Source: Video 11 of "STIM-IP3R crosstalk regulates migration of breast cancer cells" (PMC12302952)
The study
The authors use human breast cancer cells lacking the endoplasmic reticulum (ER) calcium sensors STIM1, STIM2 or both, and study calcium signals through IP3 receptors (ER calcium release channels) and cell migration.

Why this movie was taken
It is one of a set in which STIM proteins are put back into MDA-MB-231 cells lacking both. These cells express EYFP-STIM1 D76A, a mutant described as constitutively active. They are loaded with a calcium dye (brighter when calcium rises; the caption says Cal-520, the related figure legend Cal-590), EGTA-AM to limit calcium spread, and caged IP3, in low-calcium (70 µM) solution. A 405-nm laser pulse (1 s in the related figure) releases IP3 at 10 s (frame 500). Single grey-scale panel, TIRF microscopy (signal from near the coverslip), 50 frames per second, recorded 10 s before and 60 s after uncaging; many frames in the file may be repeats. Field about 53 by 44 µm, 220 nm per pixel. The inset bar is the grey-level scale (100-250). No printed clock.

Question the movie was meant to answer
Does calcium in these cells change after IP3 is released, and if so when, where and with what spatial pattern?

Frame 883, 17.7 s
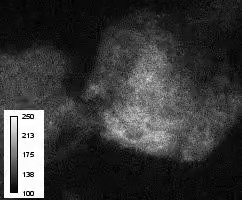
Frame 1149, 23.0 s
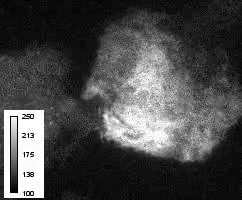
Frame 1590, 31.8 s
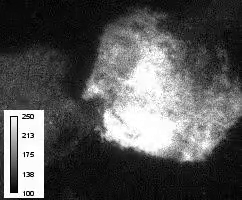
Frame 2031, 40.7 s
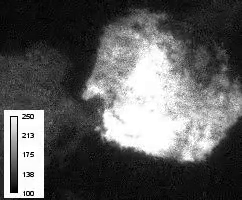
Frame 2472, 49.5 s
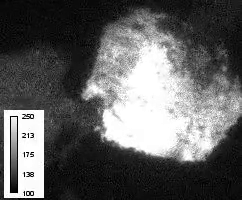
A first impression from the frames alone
Large, smooth, cell-wide calcium rise after IP3 release with no visible puff stage. Seen: the signal begins to rise 1-2 s after uncaging, in step across the base, and climbs to about 5.5-6 times rest in unsaturated outer regions without a wavefront or discrete flash. Known: IP3 receptors usually show puffs before or during a global signal, especially with EGTA loaded. The notes record puffs in companion movies, including wild-type cells, cells lacking both STIMs, and cells given back STIM1 or STIM2. Inference: STIM1 D76A may bypass clustered release through diffuse IP3 receptor leak, or may provide calcium entry. Alternatives are a strong IP3 dose, weak EGTA loading in this cell, or a response to the 405-nm pulse itself.

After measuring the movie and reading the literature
Smooth calcium rise without large local flashes
In one breast cancer cell carrying an always-on STIM1, releasing IP3 made calcium climb smoothly and almost at once across the cell base, without the large local flashes that precede the rise in three companion cells, a pattern the paper already plots and one that a partly emptied calcium store could produce.

Cells given an always-active STIM1 (D76A) test how active STIM changes calcium release by IP3 receptors. The first reader saw a large smooth rise with no puffs. This is one cell, and the claim needs narrowing: large puffs are missing, small ones cannot be excluded, and in the early window the count does not differ from WT (1 seen, 1.7 expected).

The rise itself is sound. After a small flash step shared by cells that never respond, calcium climbs from about 2 s after uncaging to 6.4 times rest in an unclipped region, and most of the base reaches twice rest within about a second, without a front. The neighbour in the same field does not rise, and cells without caged IP3 stay almost flat (Fig. 4C). That control was done in WT cells only.

The three companion cells that also show a global rise (STIM1, STIM2, S1KO) start with puffs: 14, 27 and 24 large events in the foot, against 1 here. Their own puffs, transplanted into this movie, were recovered 41-63% of the time; even so, 53, 13 and 11 would be expected. The difference from dKO is weak (1 against 5.2). Against a complete absence stand six weak focal brightenings and 5% sensitivity for 0.3 dF/F0 puffs, and a moderate excess of positive events at low threshold. Variance shows no excess here, but that test also misses WT puffs.

The cause is untested in this cell. The likeliest is low ER calcium: D76A cells hold about 70% less than dKO controls, and Lock and Parker showed in HEK cells that partial depletion nearly abolishes puffs while leaving an equally large, smooth IP3-evoked signal. A direct action of active STIM1 is thus not required for puff loss, though something beyond store content is needed to explain why dKO cells, with fuller stores, give almost no global rise. Calcium entry is less likely at 70 uM calcium but was not blocked.

The source paper already plots the pattern. Fig. 6D shows a smooth D76A trace beside STIM1 and STIM2 traces with puffs in the foot, Fig. 6G the global rise, and Fig. 6H a low initial puff-borne release. Fig. 6E reports puffs in D76A cells as well, so this cell is one end of a range. Matching ER calcium across genotypes, with Orai block and raw-frame analysis, would separate store content from STIM activity. The observation holds in narrowed form; its novelty is low.

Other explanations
(1) Active STIM1 itself promotes diffuse IP3R opening, apart from store content (authors' and first reader's reading; about 20% as the cause of missing puffs). For: global rise present with D76A, absent in dKO (Fig. 6G). Against: not separated from the 70% store loss; no co-precipitation of STIM1 or D76A with IP3R2/3 (Fig. S5H). May act together with the best explanation.
(2) Small or brief puffs below detection, with no real loss of the puff stage (about 15%). For: 5% sensitivity at 0.3 dF/F0, six weak events, 90/37 low-threshold asymmetry; D76A puffs are the smallest in the paper (Fig. 6I-J). Against: no excess variance, a weak test.
(3) Calcium entry (about 6%). For: D76A gives entry before depletion in 2 mM calcium (Fig. 6B). Against: 70 uM bath calcium, chosen to avoid store-operated permeation; D76A is already active (inference). Not tested by block.
(4) 405-nm or optical artefact (about 2%). Against: silent neighbour; almost no response in WT cells without caged IP3 (n=19, Fig. 4C, viewed); no drift. The neighbour's loading and STIM status are unknown, and the no-cage control is in WT cells.
(5) Strong IP3 dose or weak EGTA in this cell (about 2%). The rise is slower (0.26 F/F0 per s) than in STIM1 and STIM2 cells (1.3 and 1.2; all clipped), and a strong dose would be expected to give a puff flurry (inference). Dose and EGTA were not measured per cell.

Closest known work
Nearest, opened: PMC12302952 (source): same experiment; Fig. 6D, G, H plot this pattern. Nearest outside it, opened: PMC7253181, Lock & Parker 2020: IP3-evoked smooth global rise with puffs almost abolished after partial ER depletion, in HEK cells, by CPA or zero calcium, from raw data. Left as new: only that one D76A cell lies at the low-puff end, which is a detail of Fig. 6.
Openings only, not opened: PMC7259957 (annexin A1 and luminal calcium control of IP3R); PMC8302619 (KRAP loss removes puffs and global signals together); PMC10406432 (IP3R regulates STIM1-Orai, the opposite direction).

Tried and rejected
Travelling wave: plane fit R2 0.06. Drift or focus: at most 0.35 px, dark background nearly flat. Flash step as onset: common to non-responders. Claim that puffs are fewer than in WT: dropped after the sensitivity-corrected count. First detector gave false events in the dim STIM1 movie (46 pos/39 neg before uncaging) and its whole-movie totals (D76A 1, dKO 173, WT 101) are not a fair comparison because bright areas here clip after about 21 s; replaced by the foot-only detector. Variance test as proof: misses WT puffs. A check gave no printed result and was rerun as a check.

